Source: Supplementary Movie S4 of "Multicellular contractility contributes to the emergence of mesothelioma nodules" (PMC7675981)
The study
The authors film dense cultures of human malignant pleural mesothelioma cell lines for many days, follow how the cells move and arrange themselves collectively, and test what drugs that interfere with myosin II activity do to this.

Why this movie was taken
It follows one SPC111 culture before, during and after exposure to 100 µM Y27632, an inhibitor of Rho kinase (ROCK, a myosin activator). The legend gives the treatment as 47-140 h (also worded as days 3 to 7), after which the drug was removed and imaging continued for about 3 more days. Single panel, phase contrast (grey), 10x objective. The green dots are not a stain: they are virtual tracer particles, placed on a regular grid in the first frame and then moved by computer with the local image motion (optical flow). The printed clock runs from 0 to 209 h; the 58 frames are therefore about 3.7 h apart on average. Scale bar 100 µm.

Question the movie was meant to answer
How do the cells and the tracer distribution behave before, during and after ROCK inhibition, and does the behaviour differ between these periods?

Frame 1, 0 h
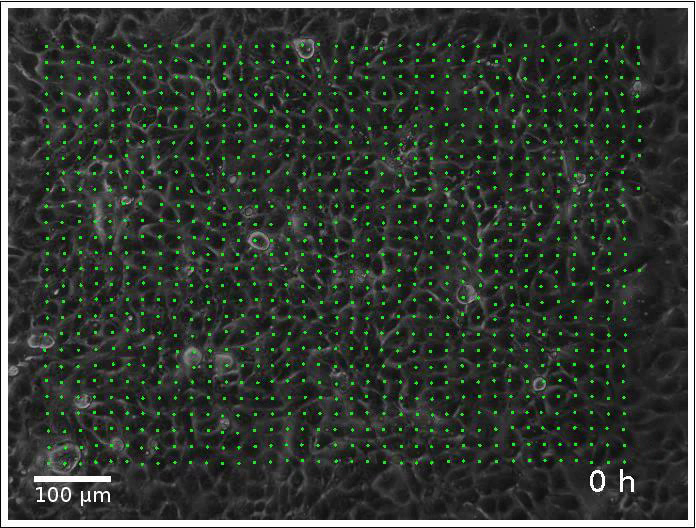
The SPC111 mesothelioma cells form a crowded, continuous sheet, and no drug is present yet. Polygonal cells, roughly 20-30 µm across, abut one another throughout the field with no open gaps. Some, especially on the lower left, are more elongated and lie side by side, so the layer may already have local alignment. The scattered phase-bright round cells have little substrate contact; they could be dividing, dying or sitting on top of the layer, and one frame cannot tell which.

In adherent cells generally, ROCK raises myosin II activity by promoting light-chain phosphorylation and by restraining myosin phosphatase. Myosin then pulls on actin, and the tension passes to neighbours through junctions and to the substrate through adhesions. In a dense sheet, the balance between this pull and adhesion helps decide whether cells stay spread, stream past one another or draw together. Y27632, from about 47 h, should lower that tension, and washout tests whether its effects reverse.

The tracers are evenly spaced, about 20 µm apart, only because they were placed that way. Later, clustering would indicate converging cell flow and thinning would indicate divergence, although each tracer follows local image motion, not an identified cell. The first 47 h provide the untreated baseline.

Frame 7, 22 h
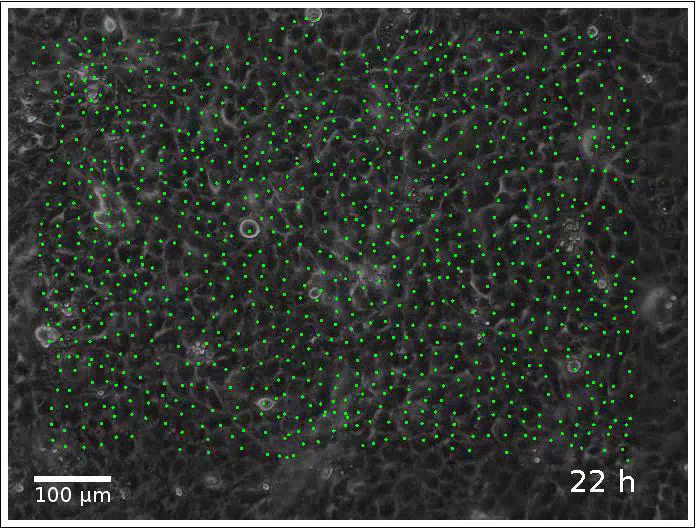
The untreated sheet is remodelling internally while staying confluent. Cells move in small groups: tracers within about two to four cell diameters tend to drift together, while groups farther apart go different ways, so the lattice loses its order gradually. The tracer field keeps nearly its original outline, and net displacements are mostly about one cell diameter or less (median about 16 µm over the 22 h, somewhat under 1 µm/h). This suggests local streaming of coupled neighbours, probably from cell crawling, division and loss under junctional tension, rather than one sheet-wide stream. Tracers have begun to bunch near the lower edge, left of centre, and thin elsewhere, hinting at local convergence, although the field overall is still about as even as at the start. It is too early to say whether myosin-driven contraction causes this.

The lower-left cells now look more cobblestone-like, so their earlier alignment was not stable. Two round cells there vanish within hours, either respreading or detaching. Another bright round cell, probably the same one throughout, persists and alternates between round and lobed; that duration argues against ordinary mitosis. Granular clusters are probably dying cells, but no gaps remain around them.

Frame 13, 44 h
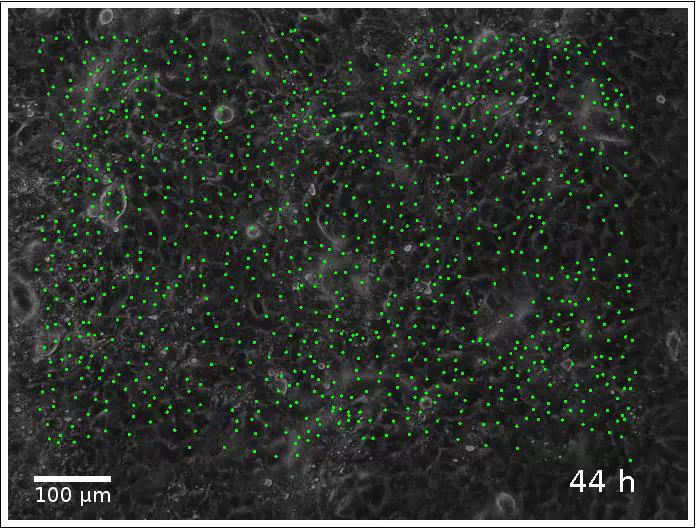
Before any ROCK inhibitor is present, the sheet is starting to sort into zones of converging and diverging flow. Tracers bunch in an upper-right band, on the left and near the lower edge, where the earlier cluster persists, and thin in patches between them. Those patches still contain abutting cells, so the sheet is deforming rather than tearing. The clusters are loose, and the tracer field keeps roughly its original outline.

Blurred raised-looking areas now sit over the layer. One, a streak beside the lower cluster, is clearest around 29-40 h and weaker by 44 h. Cells are probably crowding or piling up there, driven by ROCK-myosin tension, proliferation or both; untreated frames cannot separate these. Granular material also increases, suggesting continuing cell death, though drifting debris could carry some tracers.

The persistent round cell blurs around 33-37 h and is distinct again at 40 h, so it may be shifting height or shape. The drug should now meet a sheet that is already becoming uneven.

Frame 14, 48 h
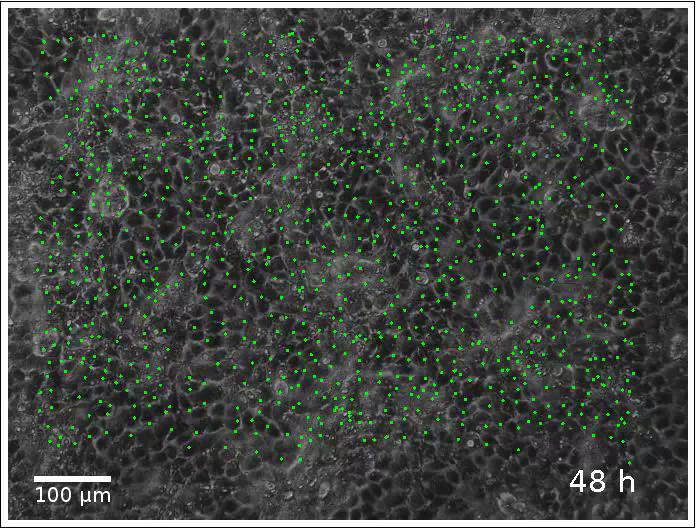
The sheet changes appearance abruptly about an hour after the stated Y27632 addition, while its tissue-scale arrangement stays almost the same. Dark, polygonal cell bodies now stand out with crisp, pale borders across much of the field, and no gaps open between them. ROCK inhibitors typically lower myosin light-chain phosphorylation and relax stress fibres within an hour, so cells may be flattening as tension drops. However, handling at drug addition could also have reset the focus, so sharper borders alone do not prove relaxation.

The large smooth-rimmed body at mid-left becomes broader and granular, which fits loss of rounding tension or a different focal plane. Several conspicuous round cells are missing from their earlier positions; they may have respread or been washed off.

Most tracers move only slightly, and the crowded bands and raised-looking patches persist. Pre-drug convergence has therefore not been undone yet; the following days will show whether it stops or reverses.

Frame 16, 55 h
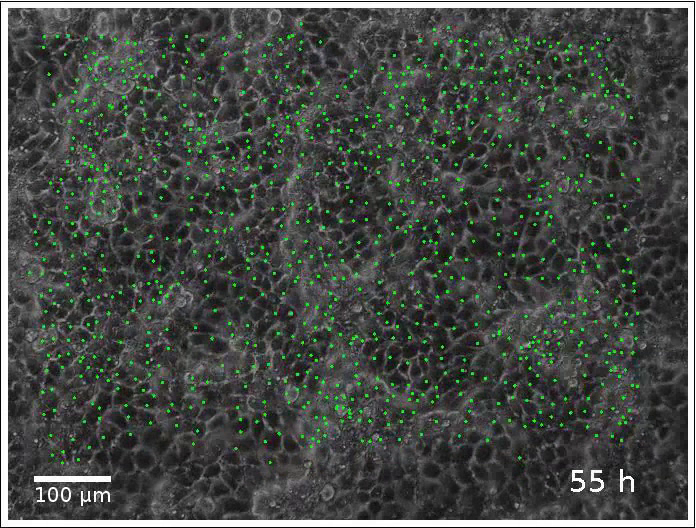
The sheet keeps moving during the first hours of ROCK inhibition, so lowering myosin activity has not frozen it. The movement is very uneven: tracers over the lower-right raised patch travel together by about 25 µm toward the sheet's right edge and slightly upward, most of it between 51 and 55 h, whereas the lower margin and most other regions shift by only a few micrometres. The lower-central and lower-right clusters persist, a small new bunch forms at the upper left, and the lower-left one loosens slightly. There is thus no general dispersal yet. Crawling can continue through actin polymerisation when ROCK is inhibited, and earlier crowding need not relax quickly; a raised patch sliding over its neighbours would look similar.

Dark cells with pale borders remain distinct and confluent, so the change seen at 48 h was more than a momentary disturbance, although a lasting focus shift is still possible. The lower-right raised patch becomes coarser, with more rounded bodies among its granules, and elongated cells now curve along its edge. Dying cells or cells piled over the layer could produce this. The broad granular body at mid-left becomes smaller and less distinct, so its earlier broadening was not sustained spreading.

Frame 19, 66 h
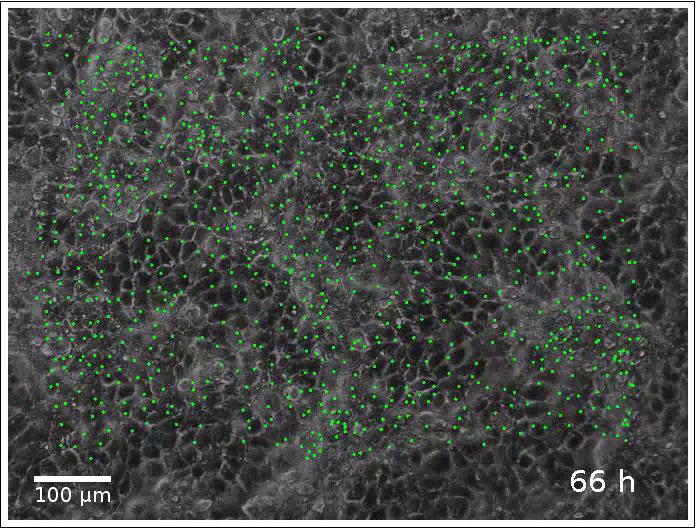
About 19 h into the stated ROCK inhibition, the sheet is still deforming locally, but the cells have neither pulled into compact aggregates nor spread back to an even layer. The lower-central and lower-right tracer clusters persist, and the latter drifts and stretches a further 15-20 µm toward the sheet's right side. The small upper-left bunch loosens, while tracers between these clusters mostly shift by less than a cell diameter and tend to move with their neighbours, so cells are carried in patches more than they swap places. Residual myosin activity and actin-driven crawling could sustain this movement; reduced tension might limit further gathering, but the untreated convergence was also slow.

Polygonal cells remain joined between the patches, whereas granular, poorly resolved material becomes more extensive right of centre by 66 h, with several round bodies in it. Cell death or overlying cells could explain this, and lost focus may contribute. The elongated cells that curved along the lower-right patch become harder to distinguish as its edge blurs, so that alignment was probably temporary. The mid-left body shrinks further into granular surroundings.

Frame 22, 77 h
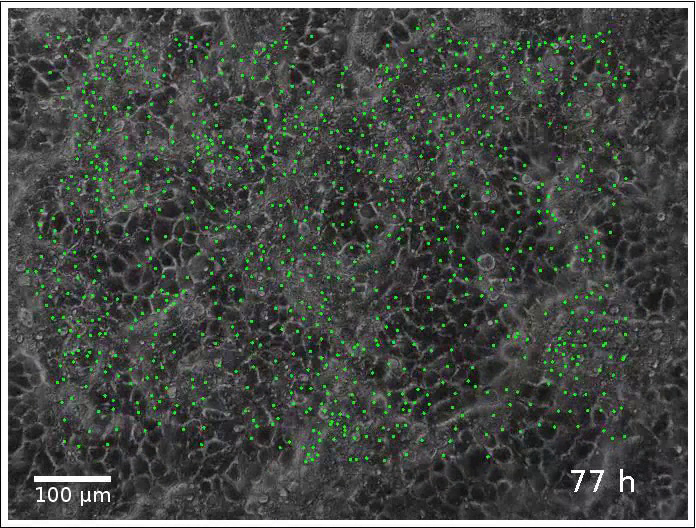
About 30 h into the stated ROCK inhibition, the sheet is still deforming, and in places cells are gathering mostly along narrow lines rather than into large aggregates. At mid-left, a short slanting row of tracers that has been present since about 48 h lengthens along the upper edge of a raised-looking streak, which becomes distinct by 70-73 h; just above it, large polygonal cells stay joined and sparsely marked. A similar short line of tracers appears toward the right by 73 h. The lower-right cluster loses its rightward extension between 70 and 73 h and becomes rounder, so that stretching did not last.

This weakens the idea that lower tension simply halts gathering, but across the whole field the tracers become no more uneven than at 66 h, so any gain is local. Crawling cells could be pressing together along these lines, helped by residual myosin activity or proliferation, but sliding overlying material could also shift tracers. The lower-central cluster barely moves, perhaps because its cells are well anchored. A large round cell appears right of centre by 73 h and persists at 77 h; its fate is unclear.

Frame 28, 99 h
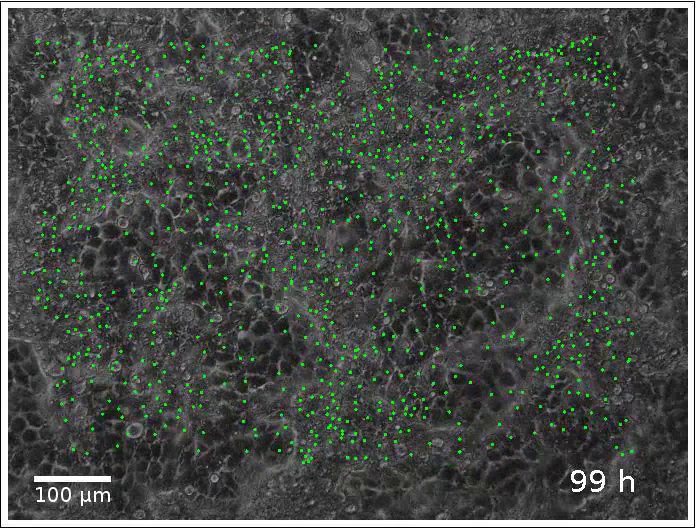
About 52 h into the stated ROCK inhibition, the sheet rearranges in detail while keeping its tissue-scale pattern: most dense and sparse tracer zones of 77 h are still in place at 99 h, and the distribution becomes only slightly more uneven. The short-lived gatherings are the small ones. Cells along the mid-left streak crowd most tightly around 81-88 h, then the tracers spread into a looser band by 99 h. A bunch below it forms around 84-88 h and also disperses, while the compact lower-right cluster opens out. The lower-central, upper-left and upper-right concentrations persist. Net movement is slow, about 0.5 µm/h. Reduced tension may let cells move together without holding or adding to the compaction, although untreated clusters were loose too.

Clearly outlined cells become confined to islands separated by granular areas. In the mid-left island, large polygonal cells give way to smaller-looking, rounded-polygonal ones, suggesting local packing or cell exchange rather than continued flattening. Piled cells or accumulating dead material could explain the granular areas, with focus contributing. The large round cell right of centre is gone by 81 h. A granular round body in the mid-left island appears as two adjacent bodies by 99 h; division and fragmentation both remain possible.

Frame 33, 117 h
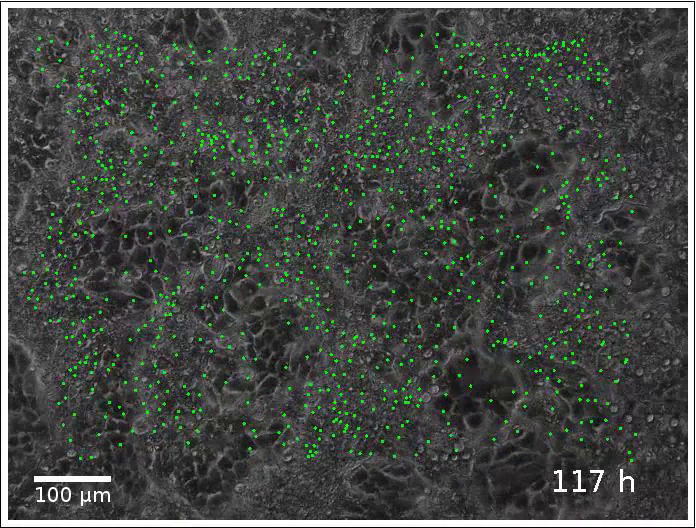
Between 52 and 70 h into the stated ROCK inhibition, cells in the clear islands change shape more than the sheet redistributes. The main tracer concentrations, upper right and lower centre, persist, as does a small bunch below the mid-left island, and most local shifts are modest. This fits slow rearrangement without strong new gathering.

In the mid-left island, the rounded-polygonal cells become irregular and partly elongated from about 103-110 h, with curved, pale borders. At lower right, a dark, sparsely marked patch becomes distinct by 106-110 h and persists. Large dark cell bodies with pale borders are visible in it, clearest along its lower side, so it is a cell-covered island rather than a gap, although its upper part is smoother and less well resolved. Low tension may let cells there spread thin.

Granular areas remain extensive with many small round bodies, probably including dying cells. The paired bodies in the mid-left island stay small and rounded, then become indistinct by 117 h; with no visible spreading daughters, this favours fragmentation or loss over division.

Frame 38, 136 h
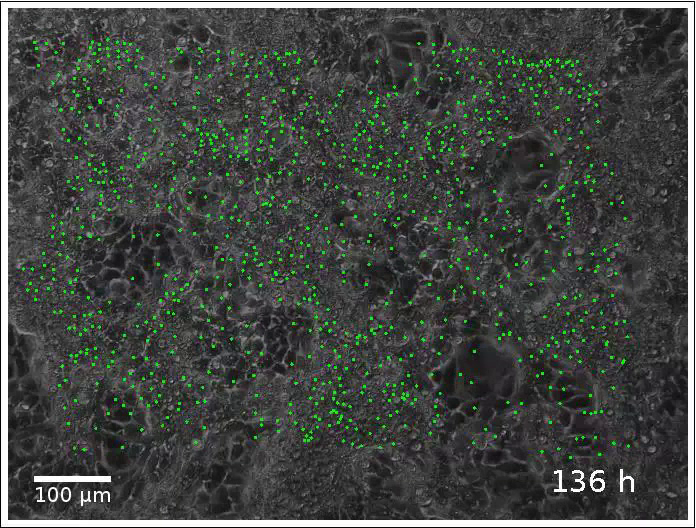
Late in ROCK inhibition, about 74-89 h after the stated addition, the cells reshape the clear islands while tissue-scale flow stays slow. The upper-right and lower-central tracer concentrations persist and become slightly denser, most tracers shift by less than a cell diameter, and the area enclosed by the tracers shrinks by only a few per cent. Nearly 90 h of inhibition have therefore neither dispersed nor strongly compacted the sheet, but have not stopped gathering completely.

The dark lower-right patch acquires a smoother, rounder outline, especially from 128 h, and stays about 100 µm across. Pale borders cross its interior at 128 h and outline cells along its lower side at 136 h, so spread, joined cells cover at least much of it. In the upper-right island, dark polygonal cells stay clearly outlined through 132 h; by 136 h the island is rounder with faint internal borders, while the area below it becomes more granular. Residual tension around the edges could round these islands, as could fluid trapped beneath a thin layer or encroaching overlying cells; focus may contribute to the faint borders.

Elsewhere, the mid-left and central islands retain small, pale-bordered cells, so loss of borders is not general. About 4 h remain before the stated washout.

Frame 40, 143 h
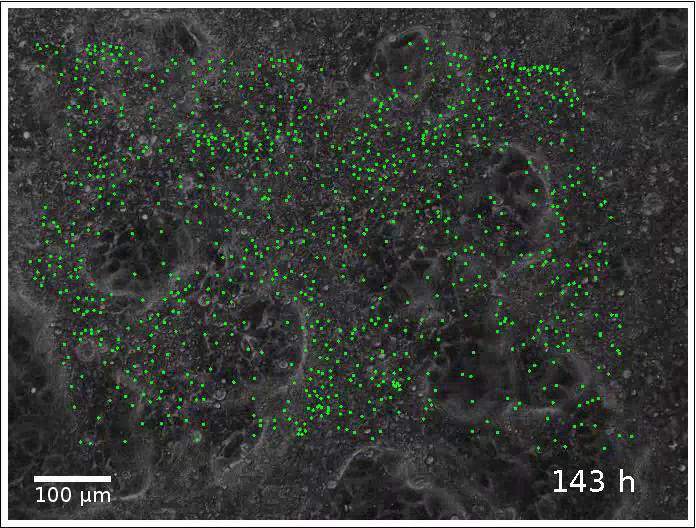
The sheet switches state within about 3 h of the stated Y27632 washout. It changes little from 136 to 139 h, then by 143 h the crisp, pale cell borders blur and smooth, raised-looking arcs bound the islands. Several islands are recontoured: the mid-left and lower-central ones gain curved rims, the upper-right one enlarges downward, and the dark lower-right patch loses its round outline and joins its neighbour.

As the inhibitor is removed, ROCK-myosin activity can recover within minutes to hours in other cells. Returning tension probably rounds and thickens the cells and pulls the granular material between islands into taut ridges. In support, tracers along the right side, including the upper-right row, move inward by roughly 10-20 µm while some at the far left move slightly inward, which a simple stage shift would not produce.

This mirrors the border sharpening at 48 h, strengthening a reversible drug effect, but both coincide with medium handling, so refocusing remains possible. Tracer clusters otherwise persist; large-scale gathering has not yet occurred.

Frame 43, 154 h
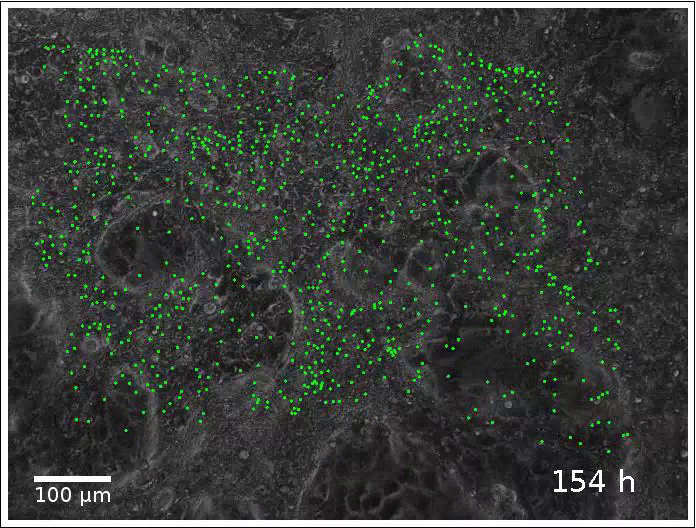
Over 3-14 h after the stated washout, the sheet draws inward on a tissue scale, consistent with returning ROCK-myosin tension. Tracers along the lower margin, left of the sheet's right corner, move upward together by about 25-40 µm, fairly steadily. The upper-right row moves inward by about 25-30 µm, mostly in the first 4 h. This is roughly 2-3.5 µm/h, and it is more coordinated than before: tracers 100-150 µm apart now often share a direction, whereas under the inhibitor agreement faded beyond about 100 µm. The lower-right corner shifts by only about 10 µm, and existing clusters mostly travel without tightening.

The granular regions probably act as linked, contractile or piled-up tissue pulling away from thinner areas. In support, the island below the lower-central cluster widens to well over 100 µm as the tracers above retreat, and its dark polygonal cells remain joined. Curved rims become distinct around the mid-left island and a lower-left one. Visible borders argue against full detachment here; the lower-right patch, where cells were outlined before washout, now looks hazy, so its state is unclear. The continued motion makes refocusing alone an inadequate explanation for the changes after washout.

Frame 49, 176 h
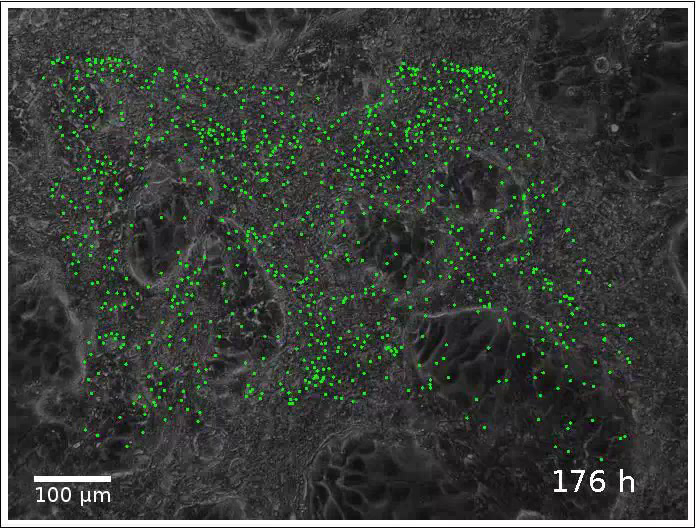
The sheet is now compacting as well as moving, as expected if ROCK-myosin tension has recovered and its granular, dense parts pull as a connected network. The upper-right tracers travel inward and down by about 30-50 µm, roughly 1.5-2.5 µm/h, most at the row's outer end, and pack closer together. The left margin moves inward by about 20-30 µm, whereas the lower-central cluster and lower-right corner end close to where they began, so anchorage is probably uneven.

The islands respond differently: the mid-left and upper-right ones narrow as surrounding tissue closes in, while dark, thin-looking areas open at the top and the upper-right periphery, and the bottom island widens slightly. Polygonal cells there remain joined, so thick tissue seems to withdraw beside, or slide over, an attached layer that stretches rather than tears.

The lower-right patch again shows elongated internal borders, now beneath a sharp rim, so cells still cover at least part of it after the hazy period that followed washout. Proliferation could add crowding, but would not by itself draw the margins inward. No isolated aggregate has formed yet.

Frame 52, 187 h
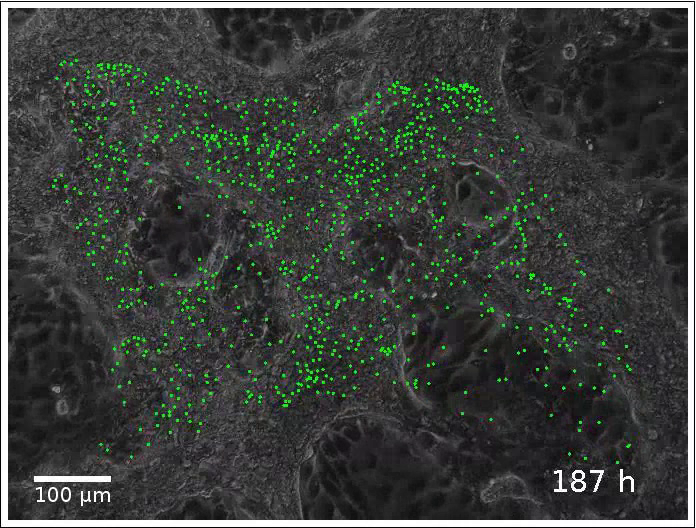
The recovering sheet is resolving into a contracting network: thick granular tissue narrows into connected bands, while large islands of flat, polygonal cells widen around it. The left and upper-right islands each advance by about 40 µm, and those at the top and bottom also grow. Tracers beside the left island move inward with its rim by about 30 µm, fairly steadily at roughly 3 µm/h, and the upper-right row shifts inward and downward by about 20 µm. The lower-central cluster hardly moves, so it may be an anchored junction where opposing pulls balance.

The widening islands remain covered by joined cells, which supports withdrawal of thick tissue from an attached layer rather than tearing. Inside the network, the mid-left island reopens to about 110 µm, so its earlier narrowing was temporary, while the one beside it closes in.

Renewed ROCK-myosin tension is the likely driver. However, an untreated companion culture in this study (Movie S3) also forms thick bands around islands of flat cells by this age, so washout restores a process that untreated cells undergo anyway; age and density probably contribute too.

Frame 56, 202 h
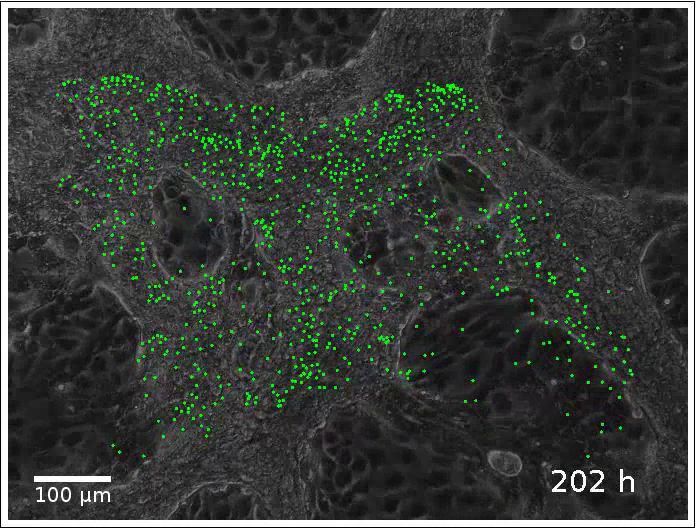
The thick tissue keeps gathering into connected bands, at a steady pace rather than accelerating. Beside the left island, the rim becomes a sharp ridge by 194 h, and it and nearby tracers move inward by about 30 µm, near 2 µm/h. Polygonal cells with pale borders lie behind it, still joined. The tracers' upper-left margin moves down by about 15-20 µm, and the top island widens. These smooth, curved rims suggest tension along the band edges, probably from recovered ROCK-myosin activity.

Pull is not simply toward one centre: the lower-central cluster stays nearly fixed, while tracers in the lower-right island's right half drift about 20-30 µm toward the right-hand band, so that corner is no longer static. The strip between the lower-right and bottom islands thins, as if this strand were failing or moving off the cells below. Below it, a bright-rimmed body that is still lobed at 191 h draws together by 194-202 h into a smooth oval about 40 µm long, possibly a small cell aggregate. The thick bands themselves have not rounded up.

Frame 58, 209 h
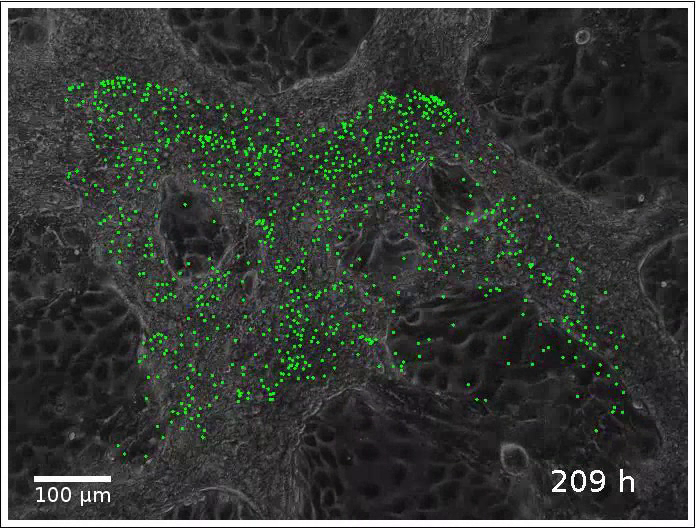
The thick tissue keeps contracting as a connected network after Y27632 removal. The upper-right tracers move about 15-25 µm inward and down, mostly in the first half of the interval, a brief faster step like the one just after washout. The upper-right island widens behind them and its polygonal cells stay joined. Inside the network, the mid-left island narrows, while the central one exchanges clear cell outlines for pale folds. Creases radiating from a corner of the small island above it suggest converging tension.

The left rim advances hardly at all. The lower-central cluster, previously almost fixed, shifts about 15-20 µm left and slightly up, so it is not rigidly anchored. The oval body at lower right becomes teardrop-shaped, drawn out at one end, so it is still changing shape but has not broken up.

Overall, movement was local before treatment, slowed under ROCK inhibition while the tracers grew uneven only gradually, and became faster and coordinated over longer distances from about 3 h after washout. This fits recovered myosin tension. Because an untreated companion culture (Movie S3) reaches a similar network at this age, the inhibitor appears to delay contraction, which resumes on removal. No spheroid has detached.

